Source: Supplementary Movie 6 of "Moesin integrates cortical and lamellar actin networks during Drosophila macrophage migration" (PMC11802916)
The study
The authors film macrophages (hemocytes) migrating inside living Drosophila embryos and study how their actin is organised, using fluorescent probes, mutants and transgenes.

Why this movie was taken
It follows a membrane-proximal actin probe over time in hemocytes without a moesin mutation or Moesin transgene, during random developmental migration. MPAct (green fluorescent) joins an actin-binding domain (F-tractin) to a membrane-targeting sequence (CaaX), so it reports actin filaments close to the plasma membrane. Top row: MPAct, F-tractin alone (actin, mScarlet) and the ratio MPAct/F-tractin. Bottom row, other cells: MPAct, CaaX alone (plasma membrane, mScarlet) and the ratio MPAct/CaaX. Single channels are inverted grey, darker meaning more signal. Ratios are in false colour, apparently dark blue low to yellow high; no colour bar is shown, and the even light blue outside cells is background. Probes are driven by the hemocyte driver Sn-Gal4. Printed clock 00:00 to 29:30 (min:s), 60 frames, so about 30 s apart. Scale bar 10 µm.

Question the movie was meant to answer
Where in migrating hemocytes is MPAct signal high or low relative to total actin or membrane, and does this change over time?

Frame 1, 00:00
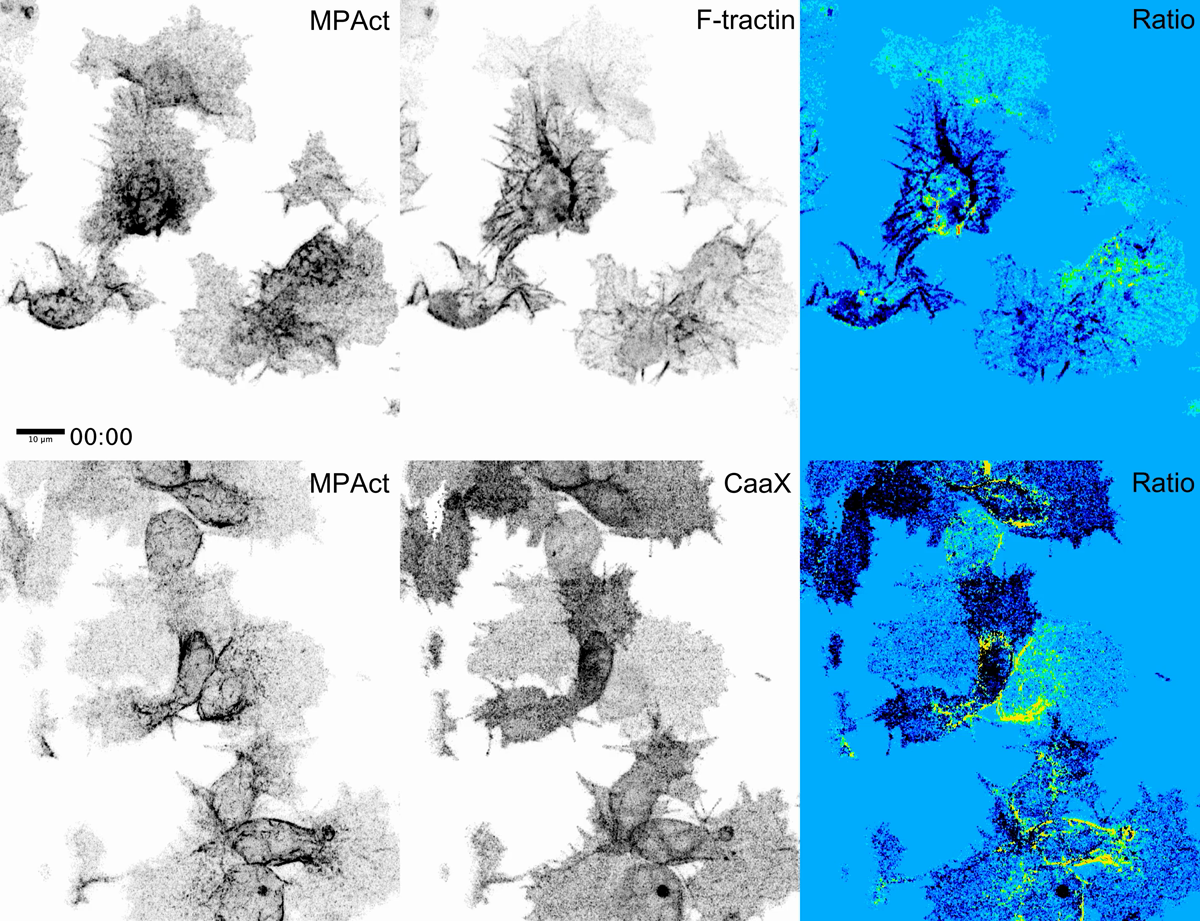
Hemocytes, the embryo's macrophages, crawl by pushing out thin, fan-shaped lamellipodia, in which branched actin polymerises against the membrane and flows rearward while bundles form spikes and internal cables. The thicker cell body, with the nucleus and vacuoles, rides behind or on top, enclosed by a contractile cortex. Membrane-cortex linkers such as Moesin tie filaments to the membrane; in other cells, such attachment restrains protrusion. These hemocytes have unaltered Moesin, so they show the normal distribution. MPAct should mark filaments close to the membrane, F-tractin reports total filaments, and CaaX corrects for the amount of membrane, including folds and overlaps.

At the start the cells are already polarised into broad lamellae and compact bodies, several of them touching or overlapping. MPAct concentrates around the bodies, and its ratio to CaaX peaks along body outlines but is low over most lamellae, so the enrichment is not just extra membrane. Relative to F-tractin, MPAct is high in patches over the bodies and low along the bundles and spikes. Either much of that actin lies away from the membrane, or it is packed too densely for a membrane-anchored probe to keep pace. Whole cells also differ in ratio, probably through unequal probe expression, so comparisons within a cell are safest. Whether the pattern follows changes in protrusion remains to be seen.

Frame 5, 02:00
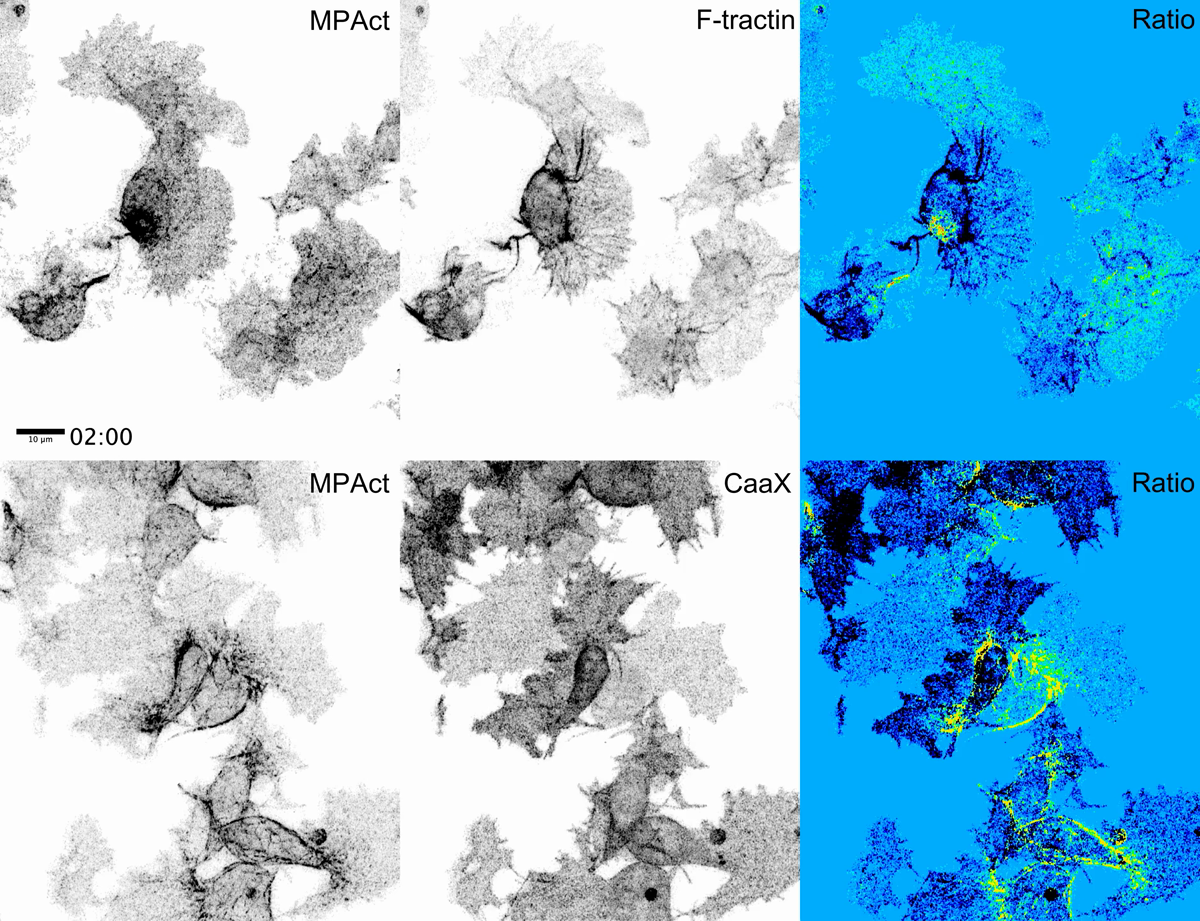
The central F-tractin-rich hemocyte breaks its symmetry and gains a clear front and rear. Its spiky margin facing the lower-left neighbour collapses within about a minute, leaving a few actin-rich strands that thin to a slack, curved thread still joining the two cells at 02:00. Meanwhile the opposite side spreads into a smooth fan with fine radial filaments. Rear contraction, probably myosin-driven, with continued polymerisation in the fan would explain this, though myosin is not labelled.

MPAct shifts with the shape: it was spread around the cell body and, between 01:30 and 02:00, gathers at the rear beside the base of the strand, where its ratio to F-tractin becomes high while the fan stays low. The neighbour's end of the thinned strand also turns high in ratio, so strands are not always poor in membrane-proximal actin. Filaments near the membrane therefore seem to build up where the cell withdraws, although bunched rear membrane could contribute.

In the CaaX cells, MPAct remains enriched along body edges and now forms longer arcs, while lamellae stay low even as their margins change. This supports a stable body-lamella difference with local remodelling within it.

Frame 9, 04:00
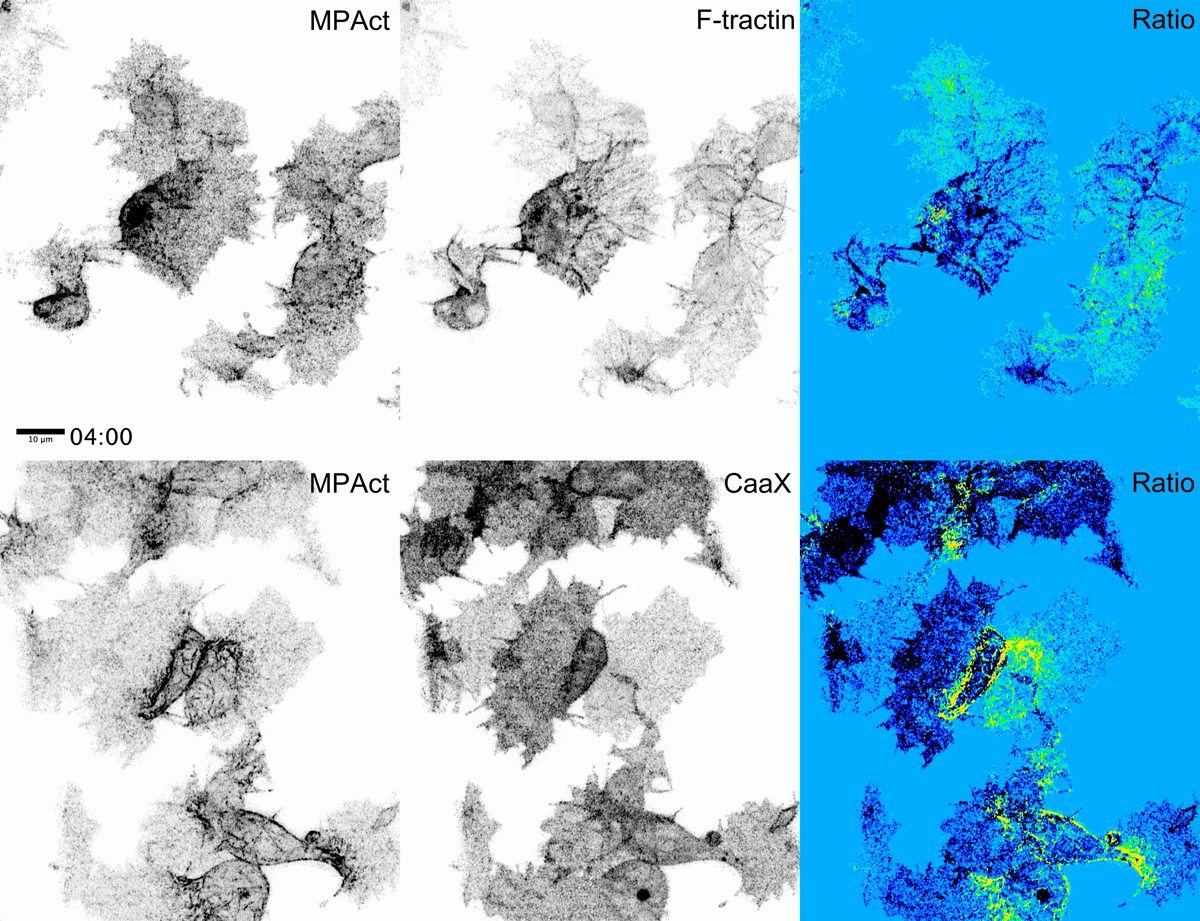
The hemocytes keep rebuilding their lamellae while membrane-proximal actin stays with the bodies. The clearest test is the CaaX-bright cell: its two lobes merge by about 03:00 into one broad fan, and the new lamella has a low MPAct/CaaX ratio while both sides of the body stay high. Newly added membrane thus carries little MPAct, consistent with weaker attachment where protrusion occurs, though attachment is not measured.

The central F-tractin-rich cell widens its fan and keeps MPAct at its rear. The high-ratio patch there spreads along the rear edge until about 03:00, then shrinks by 04:00. Its strand to the neighbour holds at 02:30, narrows to tips with a gap between them at 03:00, and is rejoined by paired strands at 04:00, so the two cells release and re-couple within a minute or so.

The small hemocyte beside the right-hand group separates from it, shrinks and gathers its filaments into a dense, radiating F-tractin focus by 04:00, probably through myosin contraction. That focus has a low MPAct/F-tractin ratio, so withdrawal alone does not raise membrane-proximal actin; position at the body or rear seems to matter more.

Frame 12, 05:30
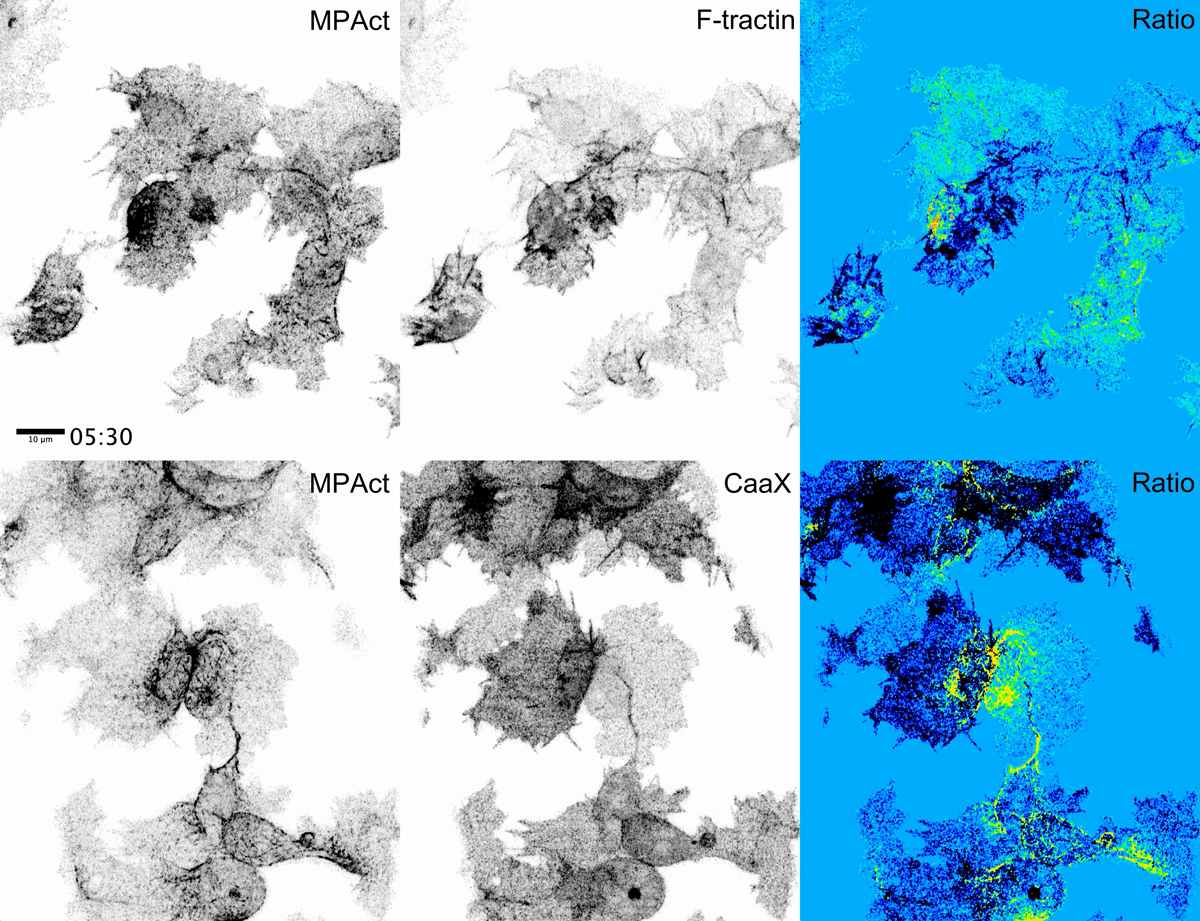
The hemocytes now reorganise around new cell contacts. Lamella above the central F-tractin-rich cell reaches the right-hand group, and by 05:30 an actin cable runs from beside the central body across the contact to that group's radiating focus. In colliding hemocytes, such a fibre is known to couple the two lamellar actin networks and store tension before they repel [PMC4398973]; tension is not measured here. The cable is low in MPAct/F-tractin, so most of its filaments are probably away from the membrane or densely bundled.

The central cell's fan, which had been widening, breaks up by 05:30 into a small lower lobe and an F-tractin-dense, low-ratio clump beside the body, yet the rear edge of its body keeps a high ratio. The lower-left neighbour withdraws from it, leaving only a faint thread, and re-spreads with thick, low-ratio bundles.

Among the CaaX cells, the lower hemocyte's upward lobe narrows into a strand with high MPAct/CaaX by 05:30. Membrane-proximal actin can therefore also concentrate on a thin, probably retracting process, not only around bodies.

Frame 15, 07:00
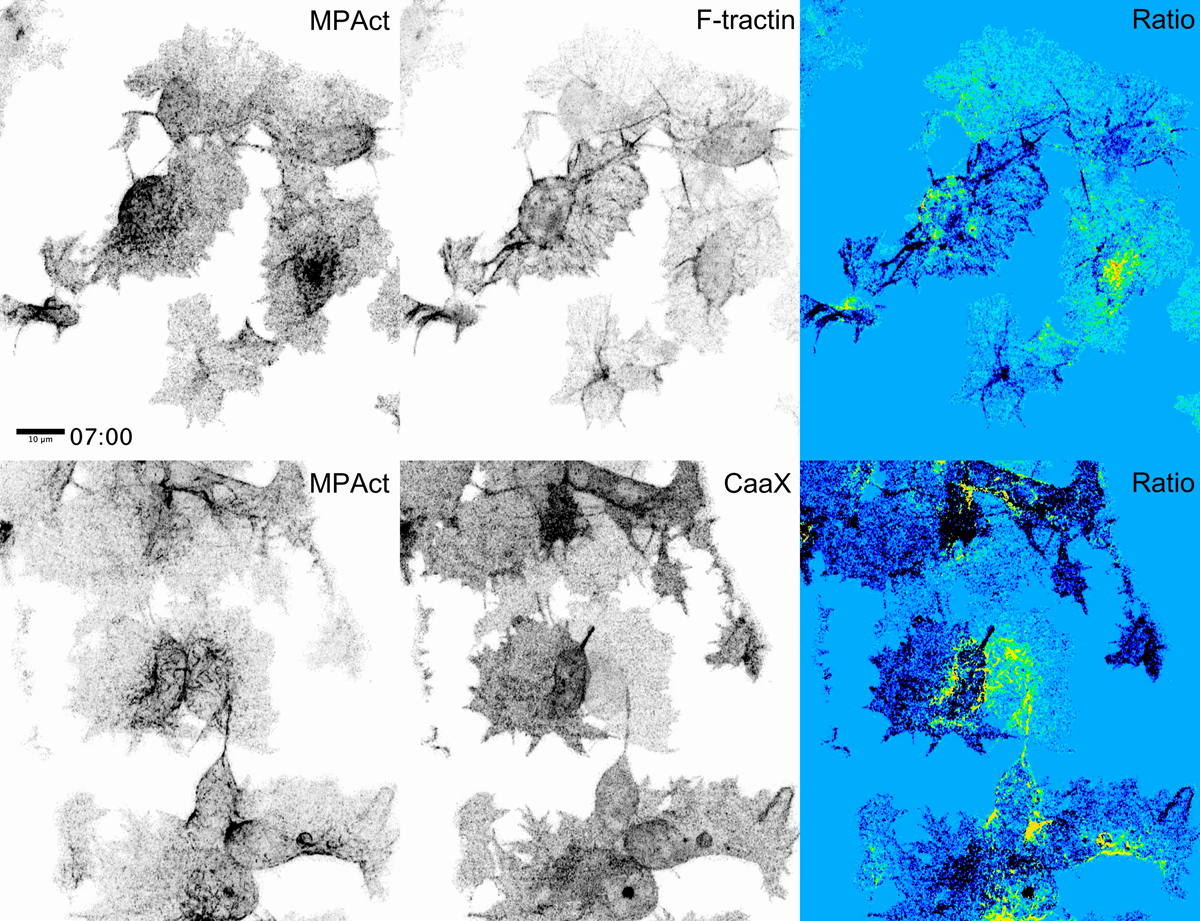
The hemocytes remain coupled while they re-spread. The central F-tractin-rich cell rebuilds a broad fan with fine radial filaments within about a minute, and by 06:30 thick actin strands rejoin it to the lower-left neighbour. Fan and strands stay low in MPAct/F-tractin, while high values persist over the body, so its earlier shrinkage was a brief collapse.

The right-hand cell builds a new MPAct-rich patch over its body from 06:30, with a high ratio to F-tractin and no matching rise in F-tractin. This suggests more filaments near the membrane rather than more actin overall. The small hemocyte below instead spreads several lobes around a low-ratio F-tractin focus, so that focus does not mean withdrawal alone.

Among the CaaX cells, the MPAct-rich strand straightens and the lower body tapers into it, suggesting tension. The CaaX-bright cell's new stubby process is membrane-rich but low-ratio, so membrane-proximal actin does not mark every narrow process.

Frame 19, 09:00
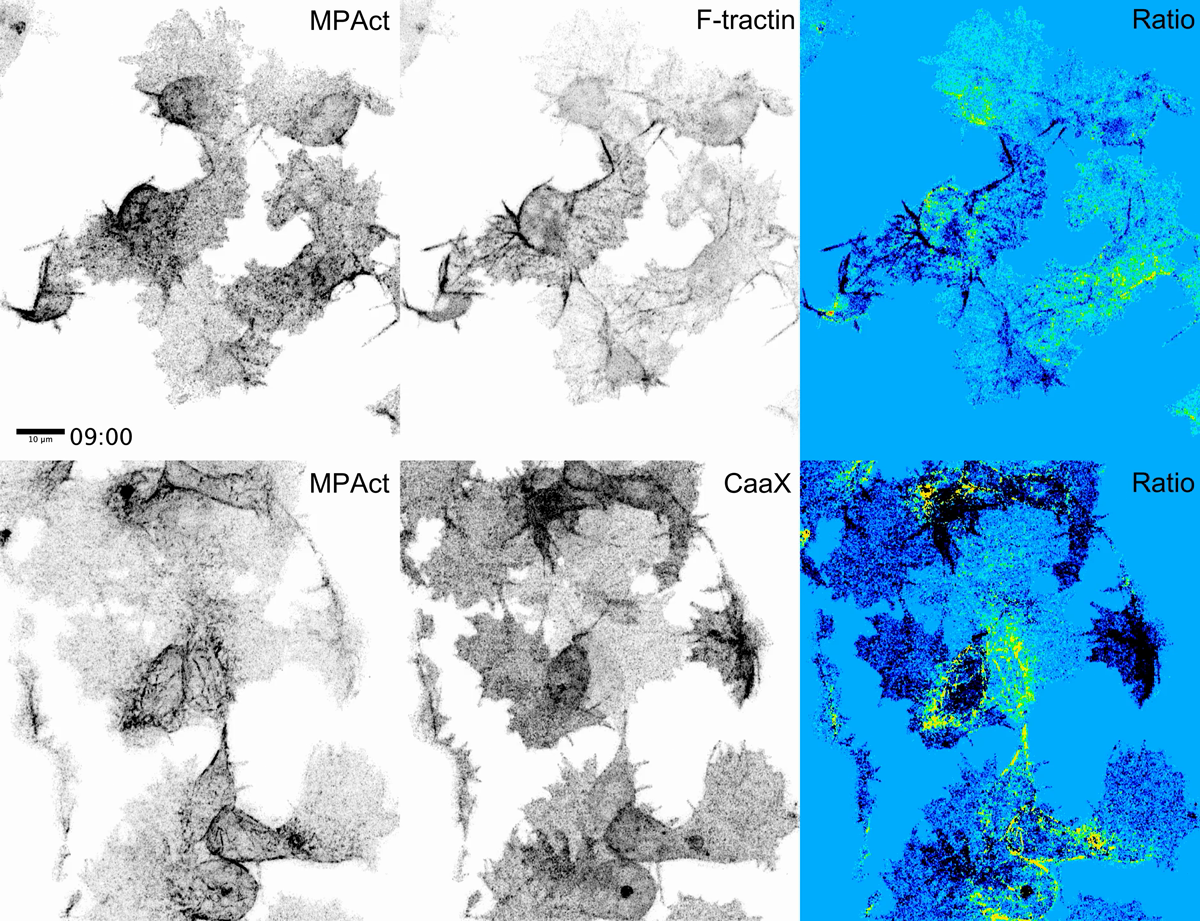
The coupled hemocytes now separate and re-pair. The actin cable joining the central F-tractin-rich cell to the right-hand group breaks up between about 08:00 and 09:00, leaving separate low-ratio stumps across a gap. This fits contact repulsion, with stored tension a possible driver. Meanwhile the small lower hemocyte loses its compact radiating focus and spreads up to meet the central cell.

The right-hand cell's MPAct-rich patch disperses by 08:00, then becomes a longer, moderately high-ratio band as the cell elongates. Membrane-proximal actin therefore appears to redistribute within about a minute of shape change. At the central cell's rear, thick F-tractin bundles now radiate from the body with a low ratio beside a remaining high-ratio crescent, so the rear carries both kinds of actin.

In the CaaX cells, MPAct lengthens into arcs outlining the CaaX-bright body while its stubby process largely disappears. The membrane-rich cell to its right spreads a spiky fan at very low ratio, supporting sparse membrane-proximal actin in new protrusions.

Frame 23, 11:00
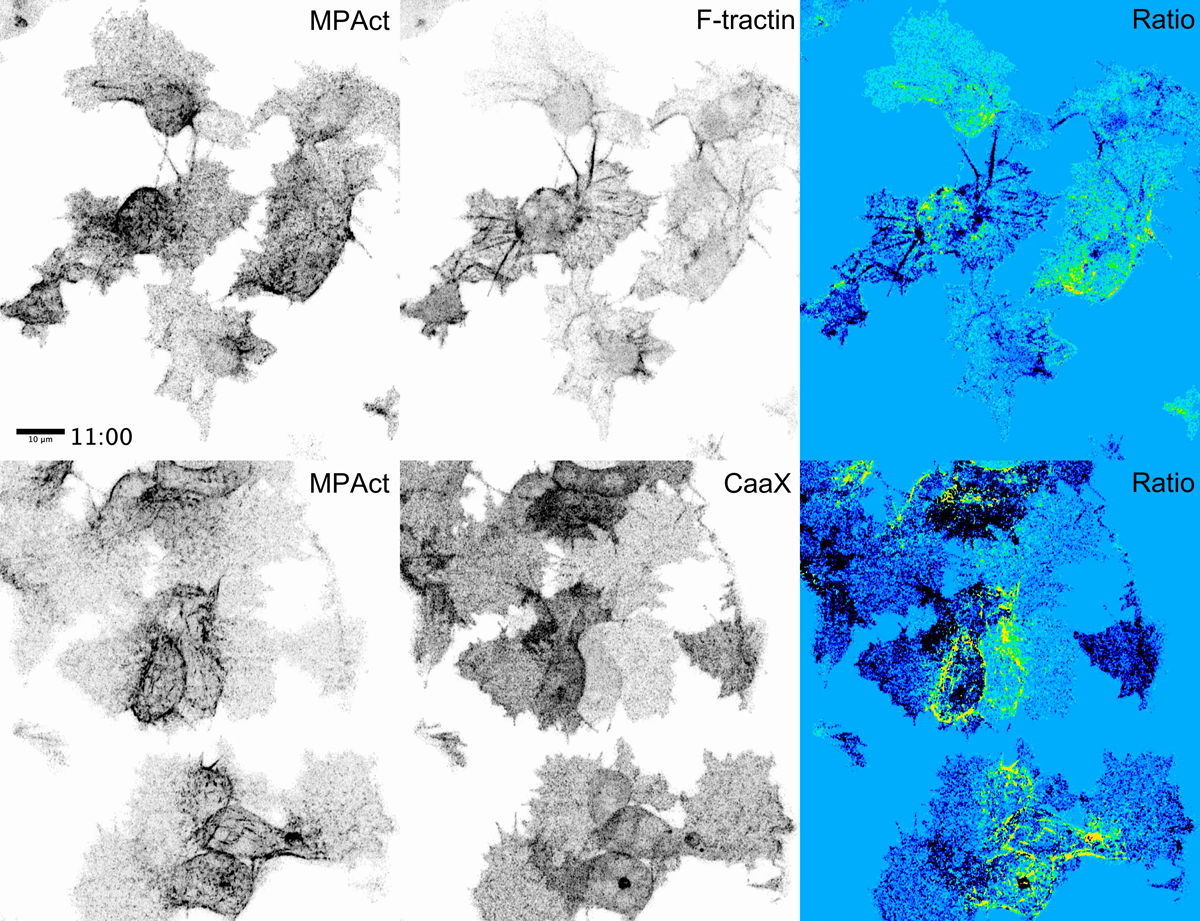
The hemocytes pull apart and recover, and membrane-proximal actin is briefly compacted where they withdraw. The MPAct-rich strand of the lower CaaX hemocyte loses contact with the pair above by 09:30, shortens, and condenses into a small spot with a high MPAct/CaaX ratio at 10:00 to 10:30. By 11:00 the spot has opened into a rounded, MPAct-outlined body bordered by low-ratio lamella. This recoil supports the earlier idea of tension, with probably contractile cortex gathering faster than membrane.

The central F-tractin-rich cell shows a similar pulse: its body MPAct condenses into a very high-ratio patch at 09:30, loosens by 10:00 and rounds up by 11:00. Low-ratio F-tractin strands now reach toward the upper cell. The right-hand cell separates from the lower hemocyte, and MPAct gathers along its withdrawing end.

The CaaX-bright cell extends a very low-ratio lobe upward while MPAct rings its body. The membrane-rich right cell loses its dense, spiky shape yet stays low, so bunched membrane alone does not raise the ratio.

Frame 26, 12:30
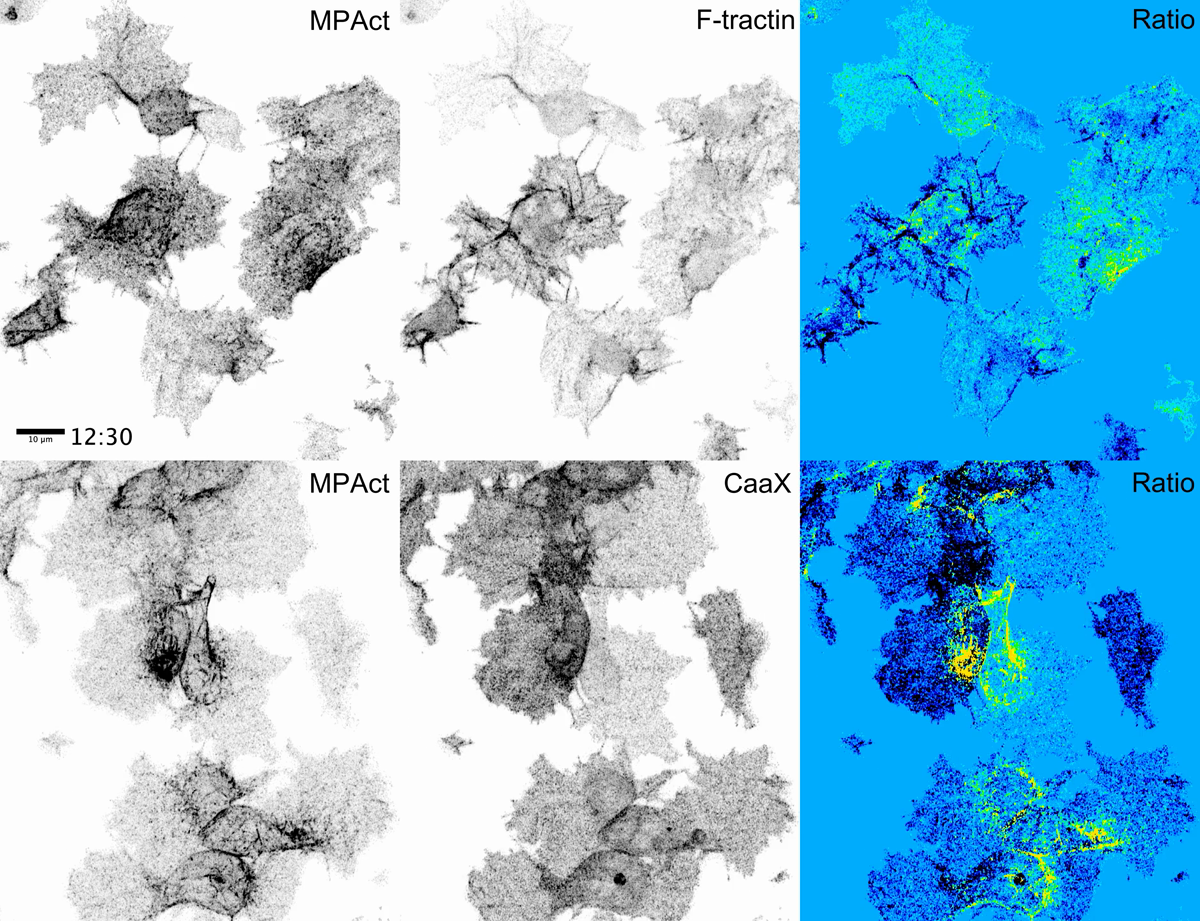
The hemocytes spread and turn while membrane-proximal actin regathers on particular faces of their bodies. In the CaaX-bright cell, the MPAct ring persists to 11:30, then condenses within about 30 s into a patch at one end of the body, bordering the broad low-ratio lamella. CaaX does not rise to match, so cortical filaments probably flowed together there. This patch lies near spreading lamella, weakening a simple "rear only" rule. Its paler neighbour's body narrows into a taper edged by high-ratio cables as its lamella expands, which suggests tension.

The right-hand cell's MPAct changes sides: the band on the end it withdrew from the lower hemocyte fades to a weaker arc at 11:30, and from 12:00 a new high-ratio band builds along another edge of the body, straight by 12:30, while the lamella opposite it spreads. That edge has probably become the rear.

The central F-tractin-rich cell draws its rear bundles into a thick, low-ratio cable at 12:00, then opens new lamella beside it by 12:30. Its MPAct spreads into streaks along the body, so the earlier condensation was transient.

